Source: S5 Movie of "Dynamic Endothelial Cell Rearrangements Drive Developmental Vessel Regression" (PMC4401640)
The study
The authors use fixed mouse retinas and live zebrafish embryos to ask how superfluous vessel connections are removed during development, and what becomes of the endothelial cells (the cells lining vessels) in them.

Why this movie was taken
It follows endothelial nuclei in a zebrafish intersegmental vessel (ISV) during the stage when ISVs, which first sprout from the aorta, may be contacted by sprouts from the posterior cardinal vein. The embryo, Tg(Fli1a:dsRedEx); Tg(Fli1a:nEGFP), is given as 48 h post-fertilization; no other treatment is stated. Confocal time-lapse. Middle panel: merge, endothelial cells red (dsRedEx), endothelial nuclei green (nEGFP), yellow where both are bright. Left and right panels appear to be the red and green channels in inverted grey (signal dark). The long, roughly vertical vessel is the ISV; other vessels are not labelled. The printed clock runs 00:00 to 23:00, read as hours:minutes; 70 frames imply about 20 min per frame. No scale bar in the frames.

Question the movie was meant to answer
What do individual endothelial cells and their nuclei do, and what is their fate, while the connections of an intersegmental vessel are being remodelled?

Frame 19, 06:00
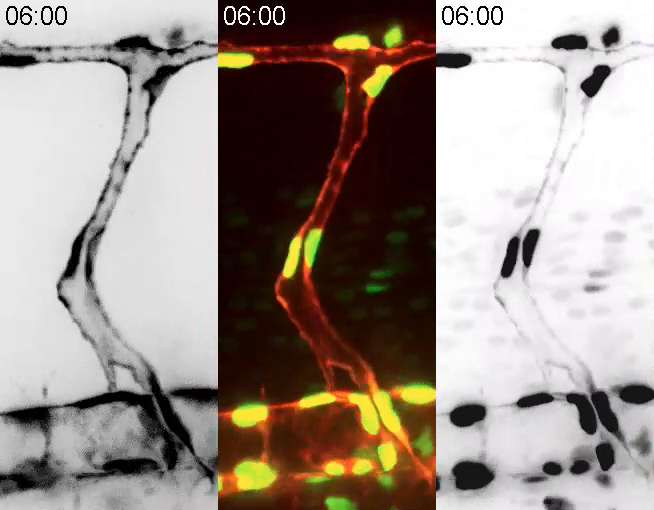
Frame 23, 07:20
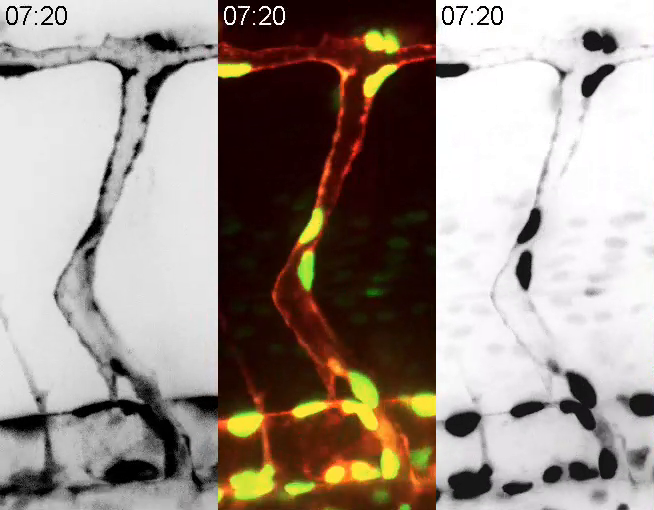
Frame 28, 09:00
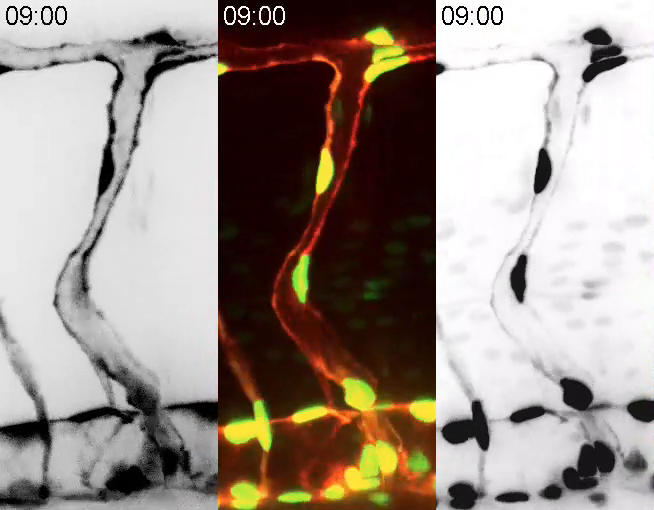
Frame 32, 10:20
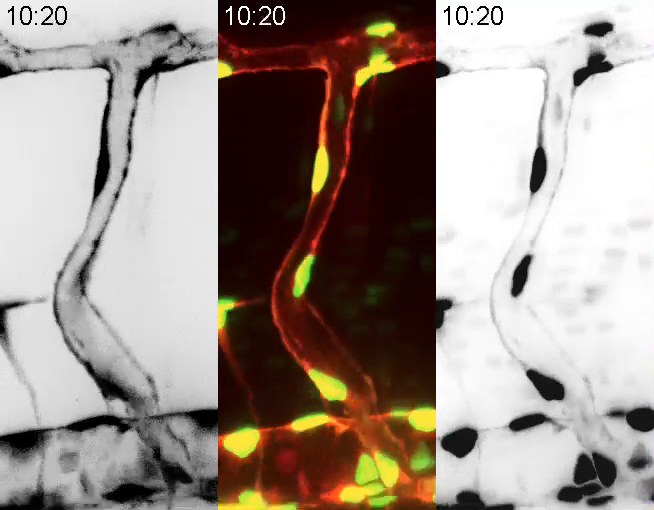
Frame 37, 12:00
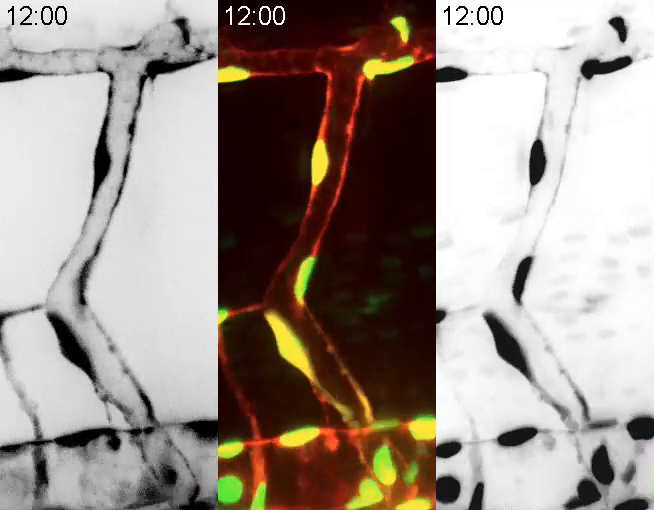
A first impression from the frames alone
A cell beside the condemned foot leaves the aortic roof toward the vein, apparently trailing cytoplasm to the foot's insertion. Seen: a nucleus in the aortic roof beside the foot stretches toward the ISV (about 02:00), withdraws, then slides down the aorta's flank from 07:40 to join the cluster near the presumed vein by 09:00. About 08:20 a curved dsRedEx strand runs from the foot's insertion toward this nucleus. The foot then thins to a thread and breaks at 12:20-12:40. Inference: this cell may own the last thread and withdraw it, so pruning could involve an aortic cell being recruited to the venous root rather than only ISV cells retreating. The thread took up no nEGFP from the venous cell dividing at 12:00, so another owner is needed. A projection could falsely join the strand to the foot.

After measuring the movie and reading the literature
Cell near pruned vessel slides toward the vein
In one fish embryo, while a vessel was losing its link to the aorta, a neighbouring cell seen in projection at the aorta's roof slid down beside the vein, but its trailing strand broke more than three hours before the link did, so it probably did not hold or pull away that last link.

What cannot be tested comes first. This is one cell in one projected movie without depth, an arterial marker or a label specific to that cell. Its identity, and the final owner of the thread, remain inference.

The motion is real. A nucleus (R) sits on the projected aortic roof beside the foot of the intersegmental vessel, next to a stationary roof nucleus (A). Early on, R sends a process to the foot's base, its nucleus bends into it near 02:00, and both withdraw by about 03:40. Between 07:40 and 09:00 R drops from 11 to 48 px below A, then holds at 49-52 px. Because A is the reference, this is not drift.

The strand is also real, but brief. At 08:20 a continuous ridge joins R to the roof near the foot's insertion. By 08:40-09:00 it has parted, leaving stubs at A and at the root. The foot lasts until 12:20, more than three hours longer, with no visible link to R. R is therefore a poor candidate for withdrawing the last thread.

Who owned the foot? Dividing cells spill nuclear GFP into their cytoplasm. When the upper vessel cell divides at about 04:20, green/red rises in the vessel's right wall (0.21 to 0.57) and in the foot (0.25 to 0.48), and the label can be followed down to the roof. Against this, the foot also measured 0.42 at frame 1, when no division was seen, and ownership may have changed by 12:20. The 12:00 division left the thread unlabelled (0.09 against 0.96 in that cell's tail), as the first reader said. In S4, the one disconnection available, the labelled thread lifts off the aorta and retracts into the vessel. An ISV owner is favoured, not proved.

Is R aortic? Its early red body spans the flank, as an overlying venous sprout might. At the left of the same movie, a nucleus rising from venous level merges in projection with a roof nucleus and emerges above it. Roof position in projection is thus not evidence of belonging to the aorta.

The source paper does not mention R; Fig 4C skips 06:00-12:40. The companion paper PMC4401649 already reports last bridging cells that retract up the vessel and one that joins the aorta. PMC6294260 traces venous lining to the cardinal vein and finds no net aortic migration. What is left as new is one possible aortic cell reaching the venous root, at about 13%.

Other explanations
Thread ownership: (a) R owns and withdraws it (first reader): for, early process to the foot base and strand at 08:20; against, the strand is lost more than 3 h earlier, the foot held ISV label at 04:20 and the S4 thread retracts into the ISV; about 0.07. (b) A or another aortic cell owns it: published in one ISV example (PMC4401649); the detached ball took up none of A's label at frames 45-46 (G 2-3), but it was already detached, so this says nothing about earlier ownership; about 0.23. (c) The cell dividing at 12:00 owns it: thread G/R 0.09 against 0.96 in its tail at frame 37; excluded unless label cannot enter so thin a process.
Identity of R (alternatives summing to about 1): (d) venous-sprout cell projected over the aorta, about 0.5: a broad dsRed body links R to lower levels at frames 1-10, R made an early contact with the ISV base as a sprout would, and at the left neighbour 1 nucleus rising from venous level merges in projection with a roof nucleus at frames 26-28 and emerges above it. Against: R sits on the roof line beside A for over 7 h. (e) cell sliding within the aortic wall and only projecting beside the root, about 0.3. (f) aortic cell truly joining the venous root, about 0.15: for, it stays at root depth to frame 38; against, no depth or arterial marker. (g) other, such as an identity error at the crowded root, about 0.05.

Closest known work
Nearest: PMC4401649 (opened), Lenard et al. 2015. Same: pruning of the aortic segment during segmental-vein formation, down to a last bridging cell; in one example the cell incorporates completely into the aorta, in another the ISV-base cell detaches and moves up. So ownership of the last link by either side is published. Left as new: only a roof-level cell beside the foot moving to the venous root, not found in the passages read.
PMC6737902 (opened), Geudens et al. 2019: three-way connections are common and the future venous ISV base is mostly one cell; same transgenes listed. Differs: aortic cells moving to the root not described in the passages read.
PMC6294260 (opened), Weijts et al. 2018: venous lining traced to the cardinal vein; no net migration in the dorsal aorta (25 cells, 6 embryos). Weighs against aortic recruitment as routine.
PMC13511000 (abstract only): cells leave the aorta to form an intestinal artery junction, a precedent at another site.
PMC3795766 (abstract only): Y-shaped intermediate, unicellular tube and detachment in the eye.

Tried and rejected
First foot-ratio run used a window that caught other structures; replaced by a tighter window and repeated beside the ISV wall. In a check frames 31-34 (0.36-0.87) rise as venous nucleus V1 passes close by and are discarded; frame 1 (0.42) is unexplained and kept as counter-evidence. In a check the venous-sprout ratios (-0.85 to 3.83) failed on background subtraction, and the left-wall ratios rest on weak red signal (18-82 levels); neither is used, so whether the sprout also took label at 04:20 is undecided. Thread ratios at frames 36 and 38 have very large SDs and are dropped. Ball tracking at frames 38-41 locked onto the ISV wall. R turning from yellow to green was rejected as a depth cue, because loss of overlap with red roof explains it. No micron conversion was used.

